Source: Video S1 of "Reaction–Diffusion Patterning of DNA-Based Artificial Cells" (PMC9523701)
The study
The authors build membraneless artificial cells, with no living material. They are roughly spherical, nanoporous condensates, about 10–40 µm across, self-assembled from cholesterol-tagged four-way DNA junctions. Each junction carries a single-stranded "base" strand, spread uniformly through the condensate, as a binding site for complementary DNA "patterning" strands added to the surrounding solution.

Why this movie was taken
It is the simplest case, with a single patterning strand, p8 (40 nucleotides, the longest used), added in excess over the binding sites. p8 carries Alexa 488 (green), so green reports where p8 is; unbound p8 in solution is too dilute to be visible. The condensates themselves are not otherwise labelled. Single-channel confocal sections of a wide field with many condensates, some touching. Printed clock from 2 min 45 s to 1 h 49 min 48 s, 52 frames (about 2 min apart if evenly spaced); the clock probably counts from p8 addition. Recording began after a delay. Scale bar 20 µm.

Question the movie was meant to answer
How is p8 distributed within the condensates over time, and how does this compare between condensates?

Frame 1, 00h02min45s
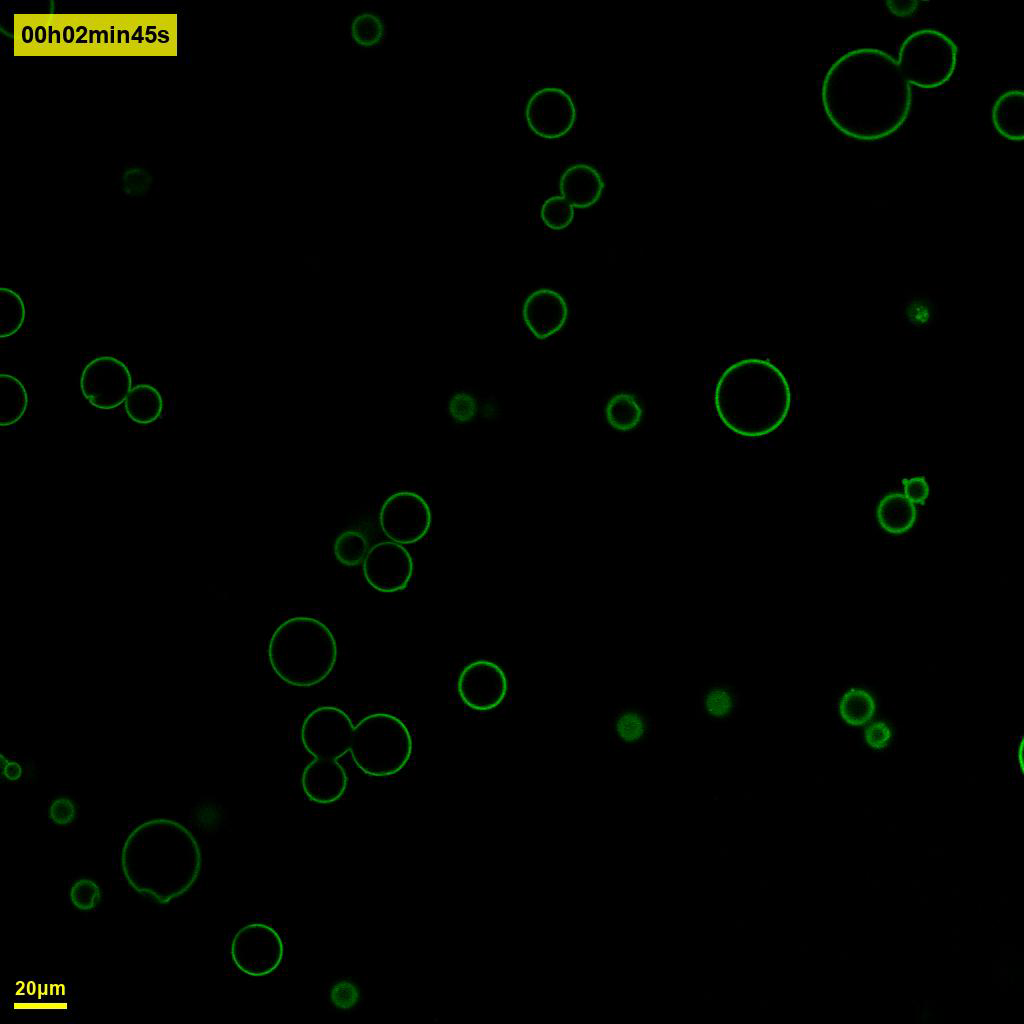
These artificial cells are porous condensates of DNA junctions held together by their cholesterol tags. With no membrane to cross, p8 can enter from the solution through the nanopores, but each strand that meets a free base strand should hybridise and stop. Unbound p8 must pass the occupied outer sites to reach free ones deeper in, so binding coupled to diffusion should produce an inward-moving front. The movie tests whether p8, a long and presumably slow strand, does this, and how the timing depends on condensate size and contacts.

At 2 min 45 s, p8 has loaded only the outermost layer: nearly every condensate has a thin, sharp rim around a dark core. The core should hold just as many base strands, so its darkness means p8 has not arrived, though this frame alone cannot rule out a lasting barrier to entry. Several condensates are joined, as in the triplet whose rim runs around the outside while its necks stay almost unlabelled. There the lobes probably share continuous DNA material that p8 reaches only from the exposed surface. The small filled discs may be grazing sections through a labelled cap, so they do not show that small condensates are already full.

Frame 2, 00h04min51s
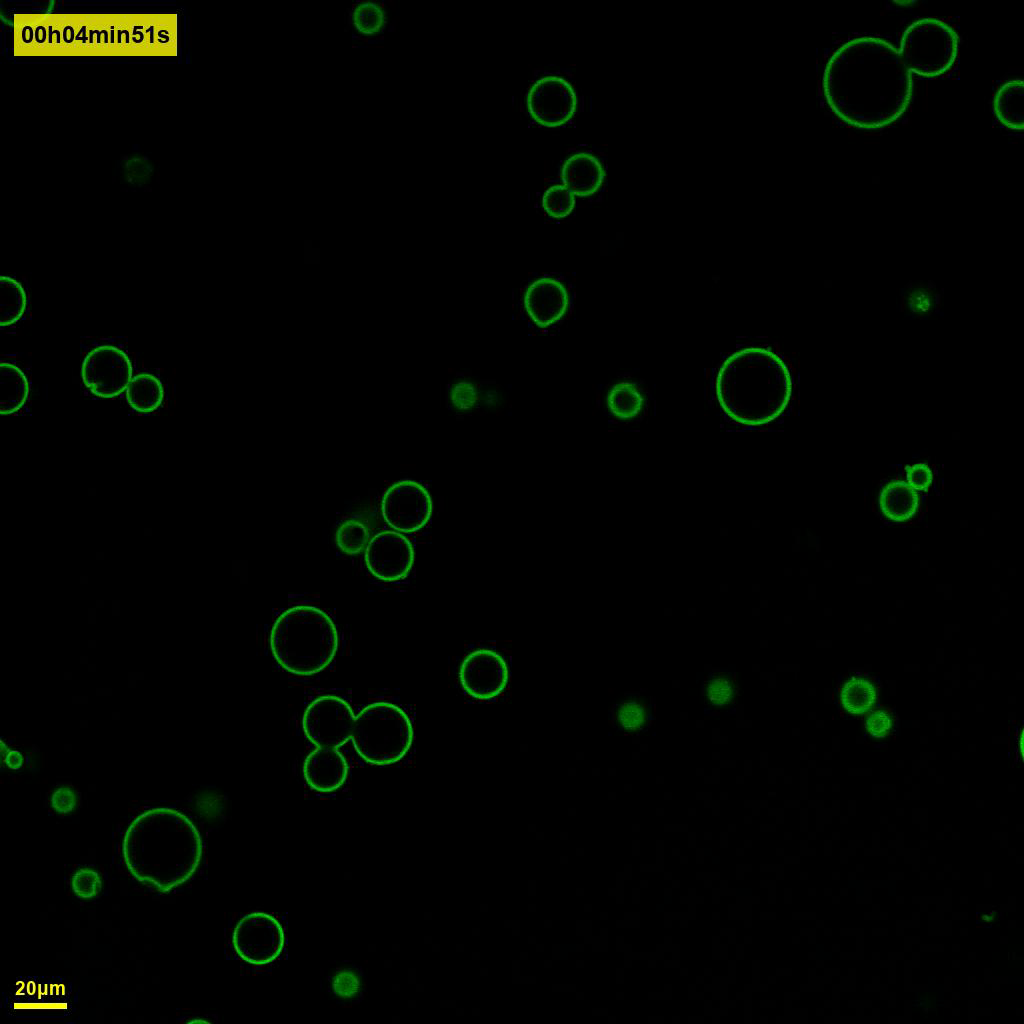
P8 is penetrating deeper into the condensates. In about two minutes the rims have become thicker and brighter while the outer outlines have kept their size, so the labelled layer has grown inward. Strands arriving from solution probably diffuse past the hybridised outer sites and bind the first free base strands they meet. That would keep the inner edge fairly sharp and the core dark, as seen here. This continued advance argues against a lasting barrier at the surface. Some of the brightening may simply mean the layer was at first thinner than the microscope could resolve.

The band looks similarly wide in large and mid-sized condensates, as expected while the front is shallow compared with the radius. Small ones have less core left, although off-centre sections would exaggerate this. In the triplet, the necks remain only faintly labelled, consistent with p8 entering from exposed surfaces. The pair above it differs: its rim continues through the contact, so those two probably touch without having fused.

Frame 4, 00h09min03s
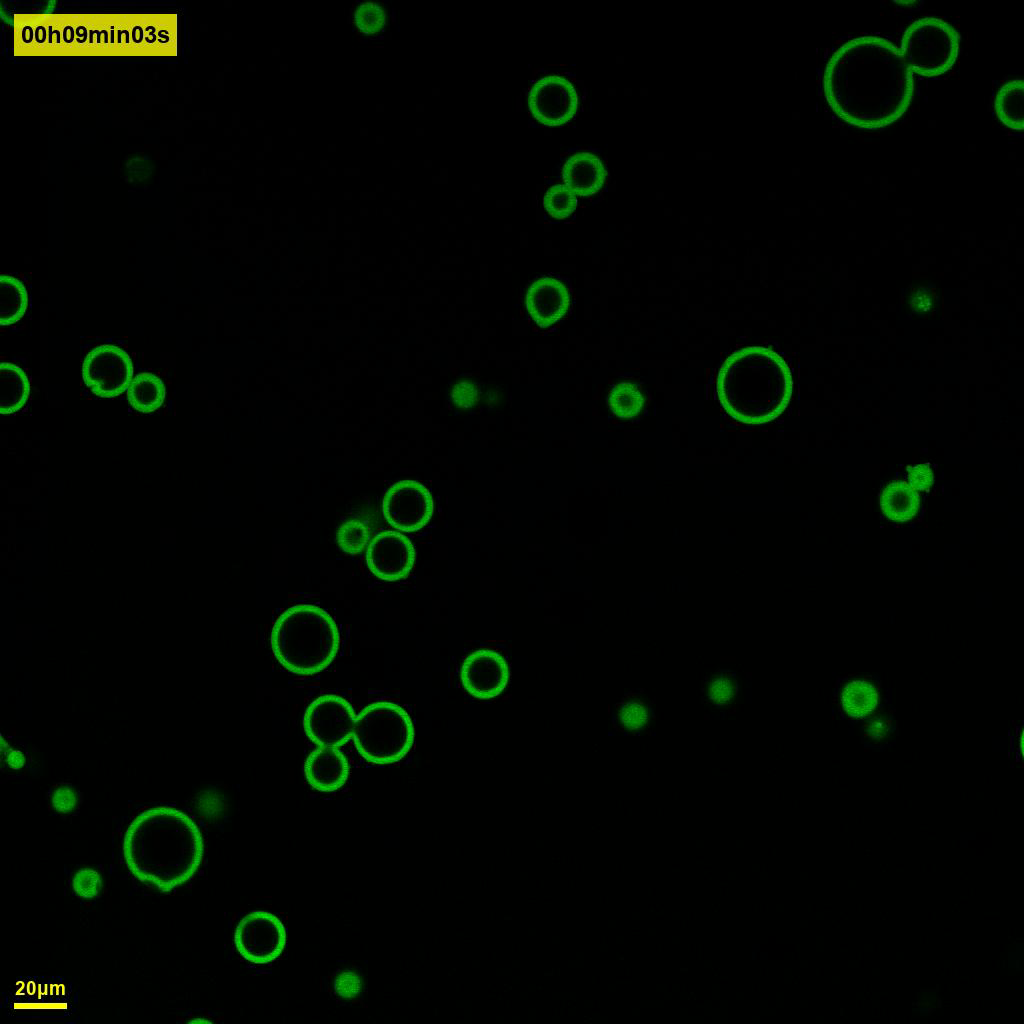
P8 keeps advancing inward in all the condensates, and the smallest are now running out of unlabelled core. In larger ones the loaded band has widened from under 2 µm to about 2.5–3 µm, around a core that is still dark. In several of them its peak brightness has barely risen in the last two minutes while its width has kept growing, so the outer base strands are probably near saturation and further uptake mainly moves the front deeper. The band is still too thin for the microscope to show whether it is evenly loaded across its width.

The band is about equally wide in large and mid-sized condensates, so size mostly sets how much core remains. A tiny condensate at the field's edge and another attached to a larger neighbour have gone from rings to nearly filled discs; slight focus shifts could contribute.

In the fused triplet, p8 entering from opposite sides of the narrow necks is now converging, and the lower neck is visibly more labelled. This supports continuous material filled from its exposed surfaces, and the front should pinch the shared dark core into separate ones.

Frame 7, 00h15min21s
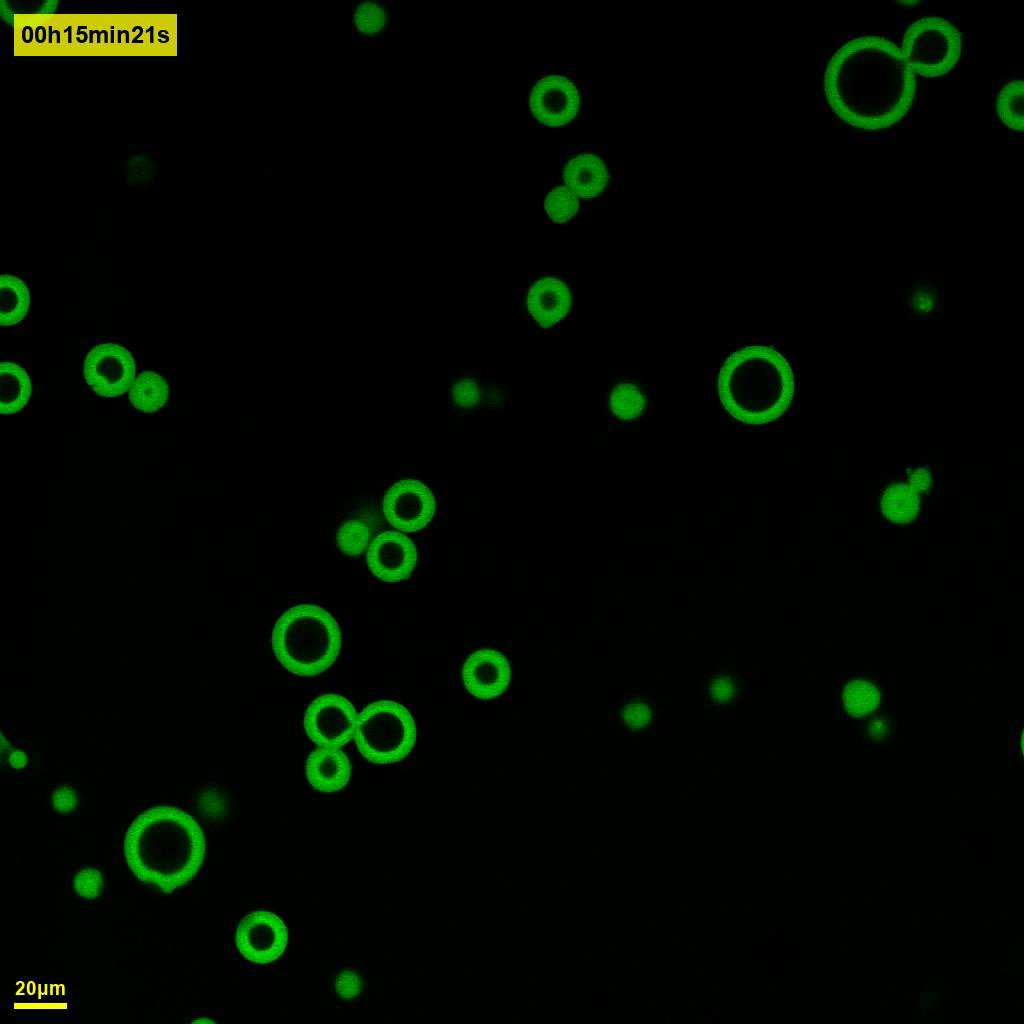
The p8 front keeps closing in at a similar pace in large and mid-sized condensates, about 0.3 µm per minute, so size still mainly sets how much core remains. From about 19 to 35 µm across, loaded bands are all roughly 4–5 µm wide; only the smaller, more curved bodies are clearly ahead, as in the triplet's lower lobe, at just over 5 µm. Several small condensates that were rings six minutes ago have lost their dark cores, although off-centre sections could exaggerate this. The band has not slowed as it thickened, which is unexpected if crossing the loaded shell were the only limit; slow entry at the surface could contribute.

In the fused triplet, p8 has bridged both necks and split the shared dark region into separate cores, as predicted.

The condensates have also begun to swell. The centres of the triplet's fused lobes have moved about 3–5% further apart in these six minutes, and other joined or touching neighbours have separated by 1–3%. Edge brightening would not push centres apart, so the network is probably expanding as it takes up bound, charged p8.

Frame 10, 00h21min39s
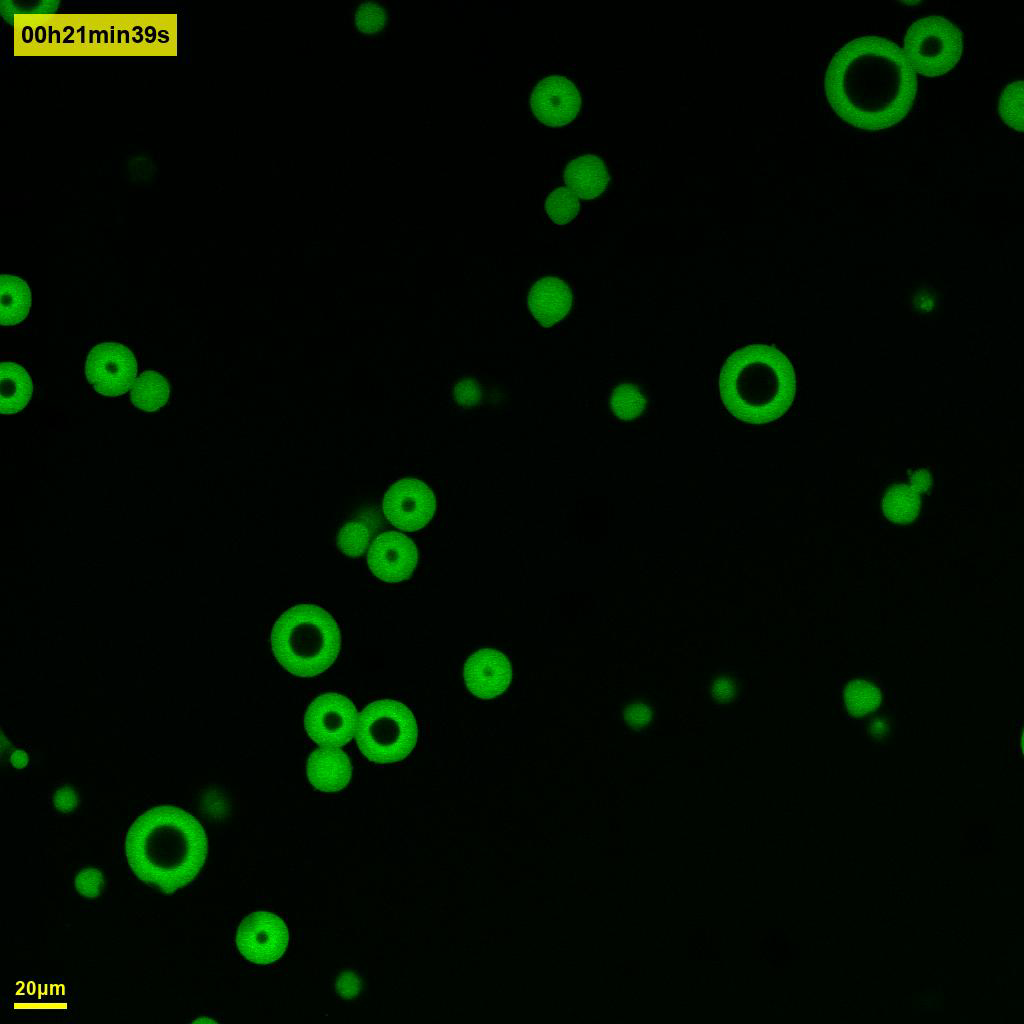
The inward p8 front is now finishing off condensates in order of size. Those about 17 µm across, including the lower lobe of the triplet, have filled to the centre; those near 19 µm keep only a small or faint central spot, and the largest still have wide dark cores behind bands of roughly 6–7 µm. In condensates near 19 µm the inner edge advanced about 3 µm, against about 2 µm in the largest. This fits a shell-volume effect: as the core shrinks, fewer free base strands remain to be filled for each step inward. The last spots look grey rather than black, probably because p8 runs slightly ahead of the front or the optical section includes labelled material above and below.

In the triplet, cores that pointed toward the necks have become round and nearly centred, so the initially lagging neck material has caught up. The neck joining the largest condensate to its smaller neighbour has been bridged too. Both fused groups and the touching pair above the triplet have spread by a further 2–3% between centres, so swelling continues alongside uptake. Small condensates that filled earlier have dimmed slightly rather than brightened, as expected if their base strands are saturated; swelling or a focus shift could account for the dimming.

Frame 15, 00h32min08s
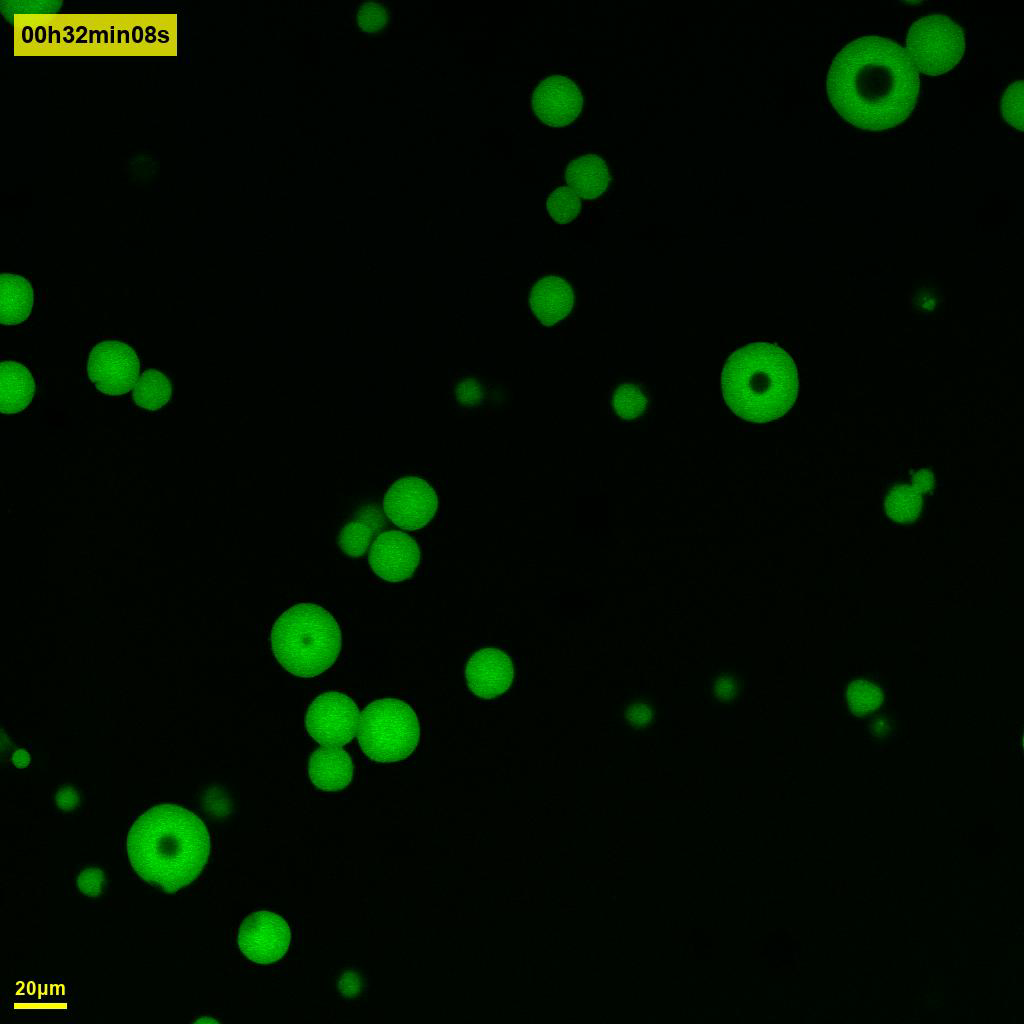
The p8 front reaches the centre of the medium-sized condensates, and the filling order still follows size. Those about 19–20 µm across lost their last core by about 24–28 min and the triplet's 24 µm lobe by 32 min, while a 27 µm condensate retains only a grey speck. The three largest, roughly 30–35 µm across, still have cores about 6–13 µm wide. From 17 to 24 µm, filling time has risen roughly in proportion to diameter. Diffusion through an ever-thicker loaded shell should give a steeper rise, so slow entry at the surface may share control.

The inner edge moved about 5 µm in the 27 µm condensate but about 4 µm in the largest, consistent with shrinking shell volume. Final cores turn grey before vanishing, probably from p8 slightly ahead of the front plus optical blur.

Touching condensates keep nearly centred cores, so small contacts barely impede entry. The centres of the triplet's lobes are now separating only slightly, so swelling is levelling off as those lobes fill. Filled, well-focused condensates hold a nearly even signal, suggesting saturated sites: so far they differ mainly in timing, not in final pattern.

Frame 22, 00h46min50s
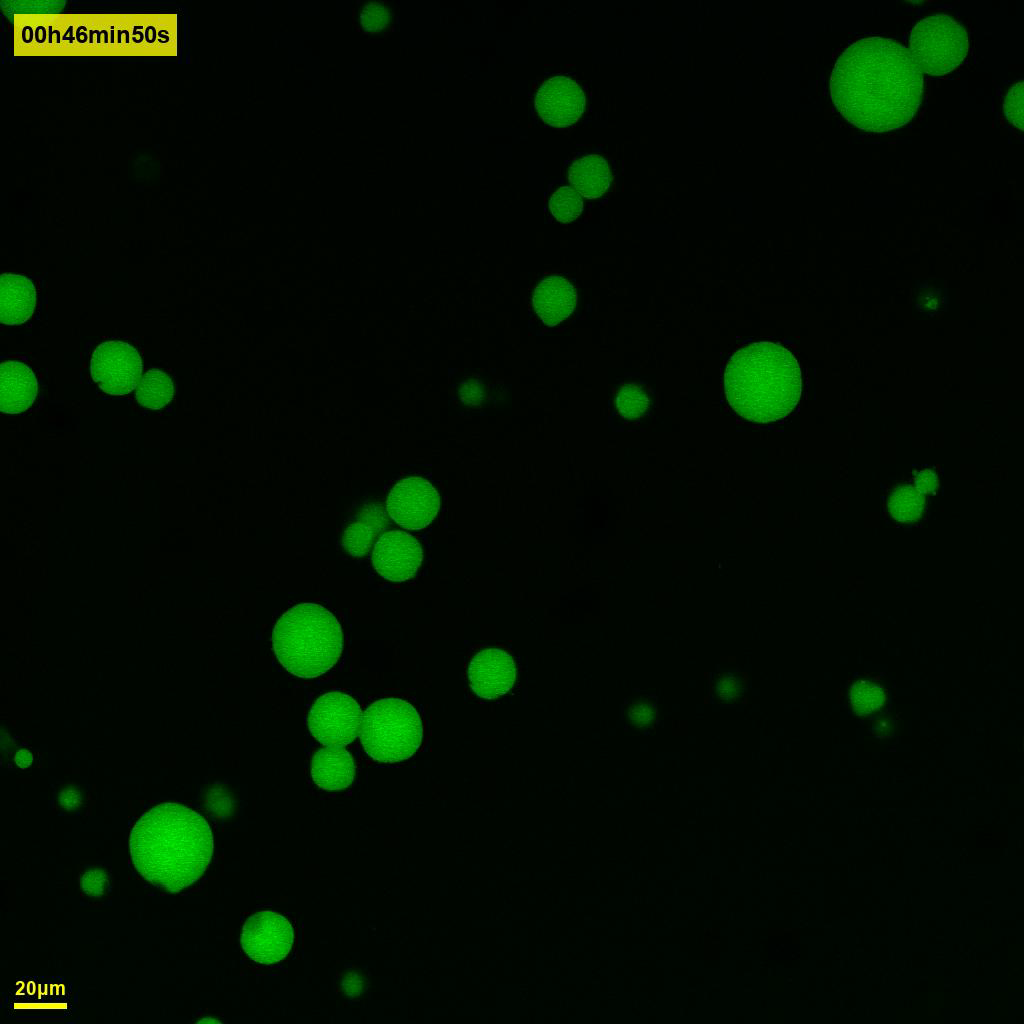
The p8 front has now reached the centre of even the largest condensates, leaving p8 throughout every one. The 27 µm condensate closes by 34 min, the two 30–32 µm ones by about 40 min, and the 35 µm one fades through grey to even at 45–47 min. Its last 7 µm of radius filled in roughly 13 min, faster than before, as expected when each inner shell holds fewer base strands.

Across the movie, condensates of 20 to 35 µm filled at about 26 to 46 min, so filling time still rises roughly in proportion to diameter. Diffusion through the loaded shell alone should give a steeper rise; slow entry at the surface may contribute, or off-centre sections may understate some diameters.

The centres of the fused triplet no longer move apart, so swelling stopped as uptake ended. By now its lobes lie about 7% further apart than before swelling began, equivalent to roughly a fifth more volume if they swelled equally in all directions. Well-focused filled condensates stay nearly steady, suggesting saturation. A darker patch at one condensate's edge persists without shrinking, so it is probably a local defect or shading rather than a delayed front.

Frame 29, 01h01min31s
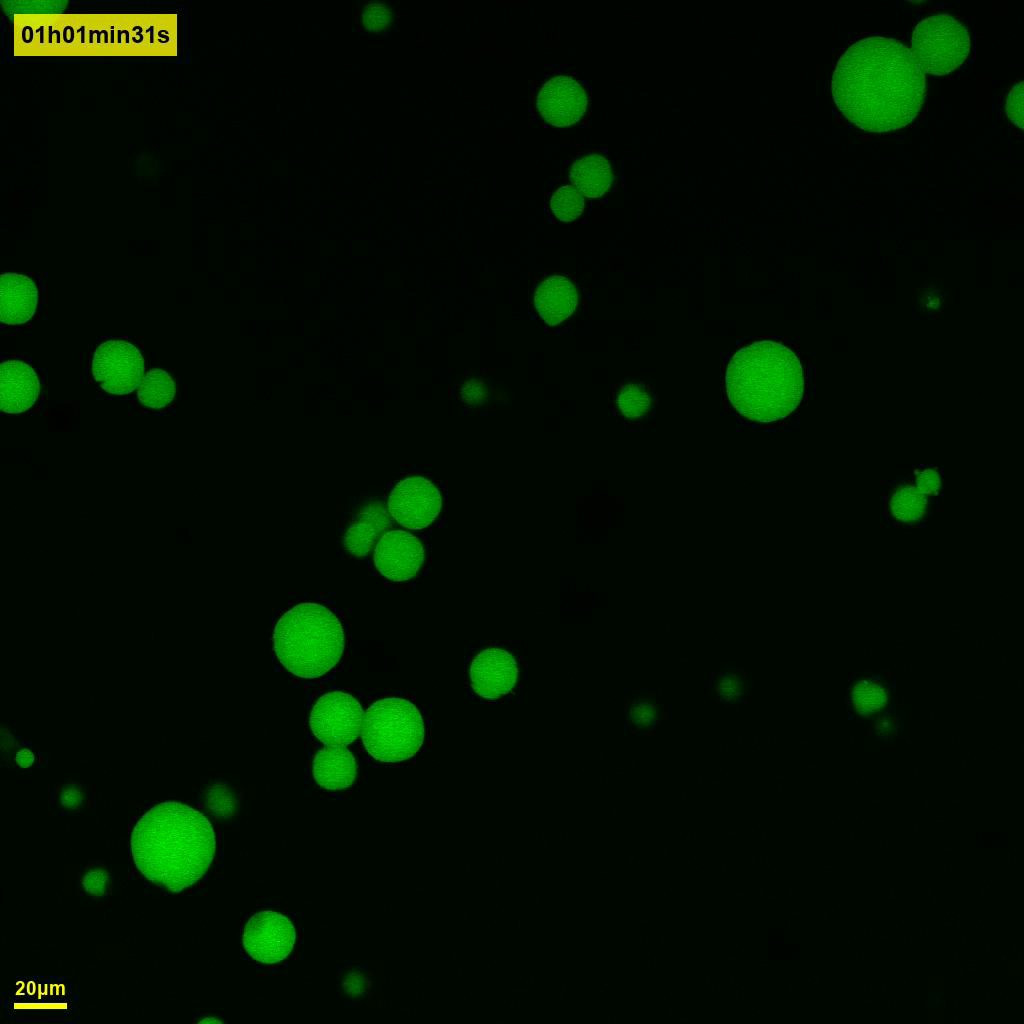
The p8 distribution has settled: over about 15 minutes well-focused condensates hold their signal, and the largest, the last to fill, stays filled to its centre. With p8 still in excess outside, this plateau suggests that the accessible base strands are essentially all occupied, so the front has nothing left to consume. It does not show that strands are immobile, because a labelled p8 swapping with another would be invisible.

Many small sections have shrunk and dimmed slightly while a blurred one beside a large condensate has brightened and the largest has widened a little. These opposite changes fit a slow upward focus drift, not p8 loss from small condensates. The spacing between fused lobes has not changed, so swelling has stopped. The triplet keeps its pinched necks and touching neighbours do not merge, as expected if the DNA network behaves more like a gel than a freely flowing liquid on this timescale.

The dark patch in one condensate persists unchanged, favouring a local defect or shading over slow filling. Brightness still differs between condensates, but section height and uneven illumination could explain that without different binding-site densities.

